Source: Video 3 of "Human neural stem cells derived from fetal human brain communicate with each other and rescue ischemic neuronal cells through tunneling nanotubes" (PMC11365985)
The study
The authors culture non-immortalized neural stem cells from human fetal brain, as floating neurospheres or as single cells. They ask whether these cells communicate through tunneling nanotubes (long, thin, F-actin-containing membrane bridges between distant cells), and test the cells' effect on neuron-like cells after oxygen-glucose deprivation.

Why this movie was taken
It appears to belong to the part on cells migrating out of live neurospheres seeded on Cultrex-coated dishes, imaged about 3 h after seeding. No injury treatment is described for this part. Single panel: grey is phase contrast; red is most likely a MitoTracker dye marking mitochondria. The paper cites Videos 3 and 4 together for mitochondria and F-actin, and the file's caption is only "Video 3", so the marker is inferred from the text and frames. Methods give 5-7 s between images for mitochondrial imaging; the interval for this file is not stated. No clock or scale bar is visible in the frames supplied.

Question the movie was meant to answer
Where is the red label in the cells and their thin processes, and do the label and the processes change over time?

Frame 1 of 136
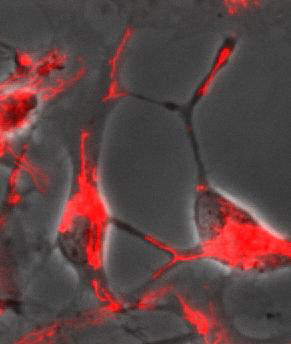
These are human fetal neural stem cells, probably spreading out of a neurosphere onto a matrix coating and touching their neighbours through thin processes. In neural cells generally, kinesin and dynein carry mitochondria along microtubules into such processes, placing ATP supply and calcium buffering where they are needed. Tunneling nanotubes are narrower, F-actin-containing bridges that in other cells can pass organelles between cytoplasms. The movie can test whether mitochondria enter these links, move along them or cross, and whether the links themselves last.

At the start, both central cells hold a dense mitochondrial mass beside a nucleus that excludes the label, which fits MitoTracker. The cell at the right sends a forked process toward its neighbour. Thread-like mitochondria fill its trunk and enter both arms, but the arm reaching the neighbour's body is unlabelled over its last stretch, so no continuous mitochondrial chain joins the two cells. The same cell's upper process is nearly empty, with one mitochondrion at its base and a faint spot below its fork. Beyond the fork, the thicker branch carries elongated mitochondria, while the thinner one has an unlabelled swelling and meets a labelled process, probably the left cell's own upper end. The companion recording of this field (Video 4), whose second label is read as F-actin, shows that label in both forks and most densely in the unlabelled end of the arm at the neighbour. F-actin alone does not make these nanotubes: neither recording shows open ends, so they may be ordinary neurite-like extensions.

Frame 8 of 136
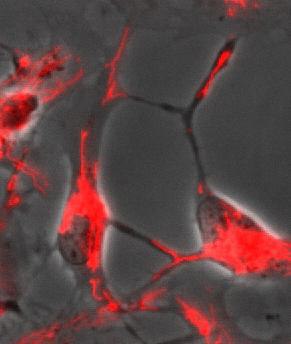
The mitochondria mostly reposition locally, and none crosses between the two central cells. The mitochondrion at the base of the right cell's upper process turns from lying across the neck to lying along it, without climbing further. It may have been caught by microtubules running into the process, though the neck could also have reshaped around it, since the nucleus just below settles slightly deeper into the cell body. In the arm touching the neighbour, the leading end of the mitochondrial thread draws back a little toward the fork, so the unlabelled stretch lengthens. Retrograde transport or shortening of the thread would both explain this.

All the links persist. The unlabelled swelling on the thin upper branch flattens and shifts slightly away from the fork, suggesting mobile cytoplasm, membrane or non-mitochondrial cargo, while the faint spot below that fork stays put. If images are 5-7 s apart, this covers under a minute, too short to rule out transfer.

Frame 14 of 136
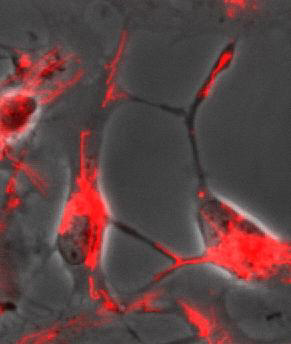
The right cell is reorganizing its mitochondria within its own body, with no net advance into its bridges. In the last two frames a thin mitochondrial strand appears across its nucleus, running from the main mass toward the neck of the upper process. Kinesin may be pulling a tubule along microtubules over or under the nucleus, though a strand already there could have come into focus.

The mitochondrion at that neck has shortened from an elongated body to a compact spot, slightly nearer the nucleus. Its earlier alignment was therefore not the start of a climb; it may have rounded up or turned end-on. The cell's lower margin also pushes outward, and mitochondria spread into it, probably with shifting cytoplasm.

In the arm to the neighbour, the mitochondrial thread moves with the fork and hardly shortens, so its withdrawal has not continued. The swelling on the thin upper branch spreads back toward the fork, so it does not travel in one direction. All links persist, without visible mitochondrial transfer.

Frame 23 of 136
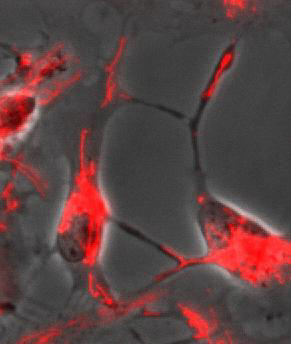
The right cell starts to pull its lower fork and arm away from the neighbour while its mitochondria keep rearranging inside it. The lower trunk shortens a little, and the dense, unlabelled end of the arm leaves the neighbour's margin, so a thin tether now spans about a sixth of the distance from neighbour to fork. In the companion recording (Video 4), the F-actin signal at this attachment falls to well under half as the dense end withdraws. The arm therefore probably belongs to the right cell, and its tip is coming off the neighbour rather than the whole link stretching. Actomyosin tension or weakening tip adhesion could drive this; the tether could be residual membrane or a retraction fibre.

The mitochondrial thread in that arm moves back with the dense end at nearly constant spacing, so the arm withdraws as a unit and there is no sign of separate retrograde transport. The upper fork and its faint spot shift toward the body only about as far as the neck itself settles, so the upper trunk does not shorten.

Over the nucleus, the strand running toward the neck does not last: it is lost early, and mitochondria lower over the nucleus then curl into a loop that becomes less distinct. This weakens the idea of kinesin-driven delivery to the upper process, and the neck mitochondrion stays compact without climbing. Mitochondria spread further into the advancing lower margin, but none visibly crosses between cells.

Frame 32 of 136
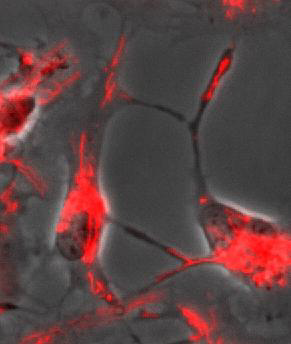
The contacts between the two cells are now loosening at both ends. The right cell keeps drawing in its lower fork, and the arm to the neighbour moves with it, its mitochondrial thread and unlabelled thickening keeping their spacing. The added length is again at the neighbour's side, where the tether grows longer without rupture; in the companion recording (Video 4) its F-actin signal is now weak beside that of the thickening. In the fork's other arm, the outer end of the labelled thread barely moves as the fork withdraws. That thread therefore spans a longer stretch, probably through stretching, anchorage or mitochondria from the trunk.

The left cell is also withdrawing: the tip of its lower process lifts away from the labelled process it touched, taking a compact mitochondrial body back with it and leaving a small rounded, label-poor body at the old contact. In this lower process, a curled thread gives way to short, compact bodies. Fission could do this, but so could coiling or turning out of focus.

Inside the right cell, mitochondria at the lower margin resolve into rounded bodies as the margin advances slightly, and a loop forms over the nucleus. The neck mitochondrion stays compact and moves slightly with the neck, again without climbing. The thin links between the cells persist, with no visible transfer.

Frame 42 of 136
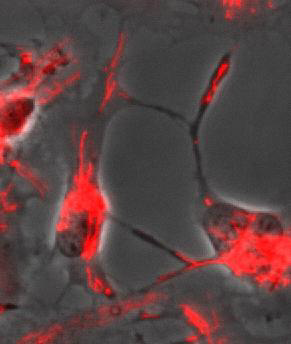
The right cell's body now shifts away from its neighbour at about the pace of the lower fork, so the trunk keeps roughly the same length. Traction on the cell's far side could pull this way: the wider companion view (Video 4) shows the body moving toward a broadening, F-actin-lined process that lies outside this frame. The arm to the neighbour moves faster than either body or fork, so it is also being drawn in at its base, by its own retraction or by the two arms joining further along. Its unlabelled thickening moves toward the fork while the tether beside the neighbour reaches about a third of the way to the fork without breaking. The mitochondrial thread there keeps its spacing from the thickening and shortens relative to the fork, which fits the arm being taken in better than transport along it.

The upper fork and its thicker branch now draw back farther than the neck moves, shortening the upper trunk and carrying their mitochondria and the faint spot toward the body. Within the body, mitochondria arc between the nucleus and a second rounded, label-poor area that becomes clearer, perhaps a second nucleus, a lobe or an overlapping cell.

In the left cell's lower process, a curled thread reappears, weakening the earlier fission idea, as the process tip continues to draw back. No mitochondrion visibly crosses.

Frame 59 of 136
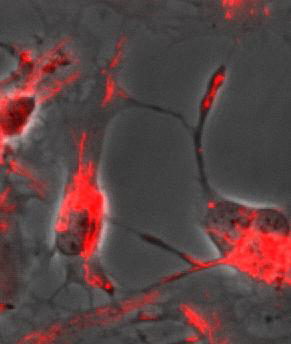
The right cell's body comes almost to rest around the middle of this interval, but its processes keep drawing in. The lower fork and its arm move several times farther than the body from then on, shortening the trunk. This shifts the likeliest cause from a body walking away to retraction of the processes themselves, by actomyosin in the process or by recoil as tip adhesion weakens. In the arm to the left cell, the mitochondrial thread and the unlabelled thickening keep their spacing. The tether beside the neighbour absorbs nearly all the extension, helped by slight withdrawal of the neighbour's margin, and now spans more than a third of the gap to the fork. In the companion recording (Video 4), its F-actin signal is only slightly above background, so it is probably mostly membrane, perhaps a retraction fibre.

The upper trunk shortens too, and the thicker branch retracts distinctly from its tip, its mitochondria moving bodily back with it. Its thinner branch lengthens, bends near the fork and shows small swellings, but stays connected.

In the process it meets, the mitochondrial thread becomes gapped, through fission, separation or loss of focus. The left cell's lower tip finishes most of its withdrawal in this interval. Several processes of both cells thus retract together, so a shared trigger, including the imaging light, is possible. The neck mitochondrion again moves only with the body, and no transfer is visible.

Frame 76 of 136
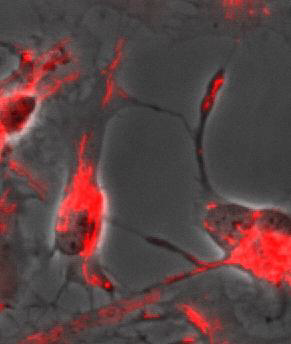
The right cell's processes keep withdrawing although its body hardly moves. The lower fork and the arm to the left cell travel several times farther than the nucleus or the main mitochondrial mass, so shortening of the processes now explains the change better than pulling by the cell body. Actomyosin contraction or elastic recoil after adhesions release could drive it. The unlabelled thickening follows the fork while the faint tether beside the neighbour lengthens a little more, intact. The fork's other arm again behaves differently: the outer end of its mitochondrial thread moves less than the fork, so the thread spans more distance, fitting anchorage or stretching.

The upper fork itself stays almost still. Its thicker branch retracts slightly, with a fine strand trailing from its tip, probably a retraction fibre; its mitochondria take on a looped outline, perhaps folding as the branch shortens.

The neck mitochondrion stays compact until late, then opens out across the neck, so its earlier compact form was reversible. The gapped thread in the process meeting the thinner branch looks more continuous again, weakening fission as the explanation. No mitochondrion visibly crosses.

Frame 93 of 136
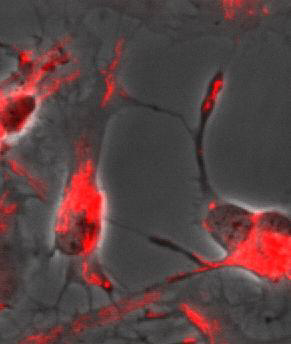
The right cell's process withdrawal has slowed, and the main change is that mitochondria clear from over its nucleus. Short threads and a curved strand lying there at first are progressively lost, leaving the nucleus bordered by a sharper mitochondrial mass. Mitochondria may be gathering into that mass along microtubules, though nuclear movement or a slight focus shift could also hide them. The neck mitochondrion rounds up again without climbing, so its opening out was brief.

The lower fork creeps toward a nearly stationary body, and both arms follow. The mitochondrial thread facing the neighbour shortens slightly, while the other arm's thread now shifts with the fork, weakening the idea of firm anchorage. The faint tether remains continuous in phase contrast and free of mitochondrial label, and spans over two-fifths of the gap; in the companion recording (Video 4) its F-actin signal has fallen almost to background.

In the left cell, the thin strand above the main mass fades fairly abruptly to a haze. Retraction is possible, but focus loss fits this speed better. The upper links hold almost still, with no visible transfer.

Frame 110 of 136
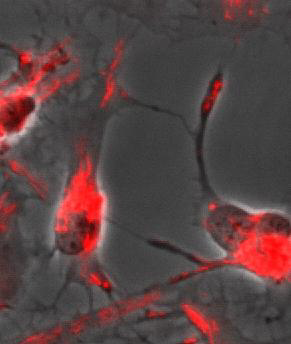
The right cell's arm to its neighbour has stopped withdrawing, and its mitochondria gather into a rounder mass away from the base of the lower trunk. The broad labelled wedge there thins, leaving only narrow threads into the fork. Dynein-driven clustering or rounding of the cytoplasm could explain the gathering. Late on, the threads in the fork and in the arm facing the left cell dim within a single frame step, too abruptly for clustering, so this part is probably loss of focus. The tether to the left cell stays continuous and unlabelled.

Mitochondria briefly return over the right cell's nucleus, and some remain beside its inner edge, so the earlier clearing was not lasting. The adjacent label-poor area now shows nucleus-like texture, making a second nucleus, possibly an overlapping cell's, more likely.

In the left cell, the fine strands above the main mass sharpen only a little. The curled thread in its lower process loses its upper part, leaving label toward the tip; tilting or fission could do this. The faint spot below the upper fork also fades, but no transfer is visible.

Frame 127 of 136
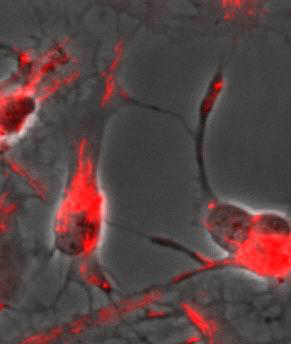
The right cell keeps mitochondria beside and over part of its nucleus through most of the interval, with the threads dimming late rather than clearing fully. The total label over the nucleus hardly changes, so strands tilting or passing slightly out of focus, or small local shifts around the nucleus, fit better than a second wave of clustering.

Its lower fork creeps slightly toward the body, and in the last part of the interval the unlabelled thickening moves at least as far. The tether to the left cell therefore lengthens a little again and stays intact, which suggests that tension in the arm has not fully gone. The mitochondrial thread at the arm's base becomes more distinct again, as expected if its dimming was a focus loss, but does not advance.

In the upper fork's thicker branch, two bright bodies give way to one compact spot near the tip above a dimmer thread; rounding, tilting or redistribution could do this. In the left cell's lower process the curl reappears briefly, then dims again, favouring tilting over fission. That cell's upper strands come back sharply without clearly growing, which supports focus loss for their earlier fading. All links persist, with no visible transfer.

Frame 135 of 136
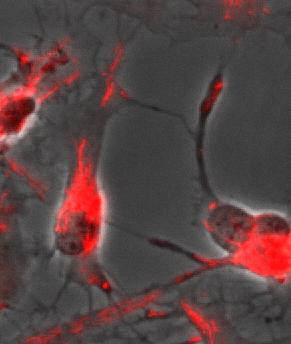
The cells end with every link intact, and the main change is again local movement of mitochondria around the right cell's nucleus. The label at the junction between its two label-poor areas stretches into an arc along the neighbouring one's upper edge, then dims within a few frames. Short-range movement along microtubules or a thread crossing focus could explain this. The neck mitochondrion does not climb.

The lower fork is almost stationary, but the unlabelled thickening shifts slightly back toward the left cell, shortening the tether a little. This reverses its latest movement, suggesting that the tether can recoil or that tension in the arm has eased. The end of the mitochondrial thread shifts the same way by a smaller amount, so the arm moves largely as a unit, and no mitochondrion enters the tether.

The faint spot below the upper fork is visible again at its former position, so its fading was probably focus loss. Over the movie, mitochondria occupy the thicker processes and reposition there, while the thinnest links stay unlabelled. No transfer is seen, though rarer or slower transfer remains possible.

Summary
These neural stem cells keep most mitochondria around the nucleus and place some in their thicker processes, probably along microtubules, while very thin links join neighbours. At the start, the right cell contacts its neighbours through two forked processes (frame 1). From about frame 14, its body shifts away from the left cell and its lower fork draws in; the upper trunk shortens from about frame 28 to 59. The body nearly stops by about frame 50, but the lower fork and its arm keep withdrawing until about frame 93. Far-side traction could move the body, while the later change fits retraction of the processes themselves. The arm to the left cell withdraws almost as a unit: its F-actin-dense, mitochondria-free end leaves the neighbour from about frame 14, and a faint tether spans over two-fifths of the gap by frame 93. The upper fork's thicker branch shortens and carries its mitochondria back, while its thinner branch lengthens and bends. The left cell's lower process also lifts off its contact (about frames 23-50), leaving fine strands below it. Mitochondria repeatedly rearrange around the right cell's nucleus. The file holds 135 images and a blank last frame; at the methods' 5-7 s spacing it would last 11-16 minutes, but its interval is unstated.

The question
The movie answers the question partly. The label lies in threads and bodies around nuclei, in the lower trunk, in the basal part of both lower arms and in the upper fork's thicker branch. The thinnest links carry no visible label (frames 1, 59, 135). Both change: mitochondria shift, round up and reappear locally, while processes retract, lengthen or thin (frames 14-93), then hold nearly still (frames 110-135). The right cell's followed links persist, and no mitochondrion visibly crosses them. Focus changes confuse some label changes, such as the single-step dimming at frames 105-106. The companion recording of the same field (Video 4) shows the label read as F-actin in both forks, but the long tether falls almost to background. Open-endedness and slower transfer remain unresolved, so these links cannot be called nanotubes from this movie. No comparison condition is shown, and several processes of both cells retract together, so an effect of imaging light cannot be excluded.

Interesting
1. The link to the left cell becomes a thin tether as the arm's tip comes off its neighbour (frames 14, 23, 59, 93). In other cells, nanotubes can form as touching cells move apart (PMC13237313), and this may be an early stage or simply a retraction fibre. The thinning is clear, and its F-actin signal fades as it lengthens, which favours a membrane-rich tether; a few filaments could escape detection. Membrane imaging, electron microscopy and dye transfer could distinguish them.

2. The upper fork's trunk stays nearly free of mitochondria while its thicker branch holds several, and the neck mitochondrion never climbs (frames 1-135). The branch may keep an anchored local pool, or belong to another cell. The distribution is clear; the cause is a guess. Sparse membrane labelling, photoactivated mitochondria and microtubule or syntaphilin imaging would test this.

3. A second rounded, label-poor area becomes distinct beside the right cell's nucleus (frames 42-135). It could be an overlapping cell's nucleus, a binucleate cell or a lobe. A second nucleus seems likely, but its ownership is uncertain. DNA and membrane stains with z-stacks would settle this.

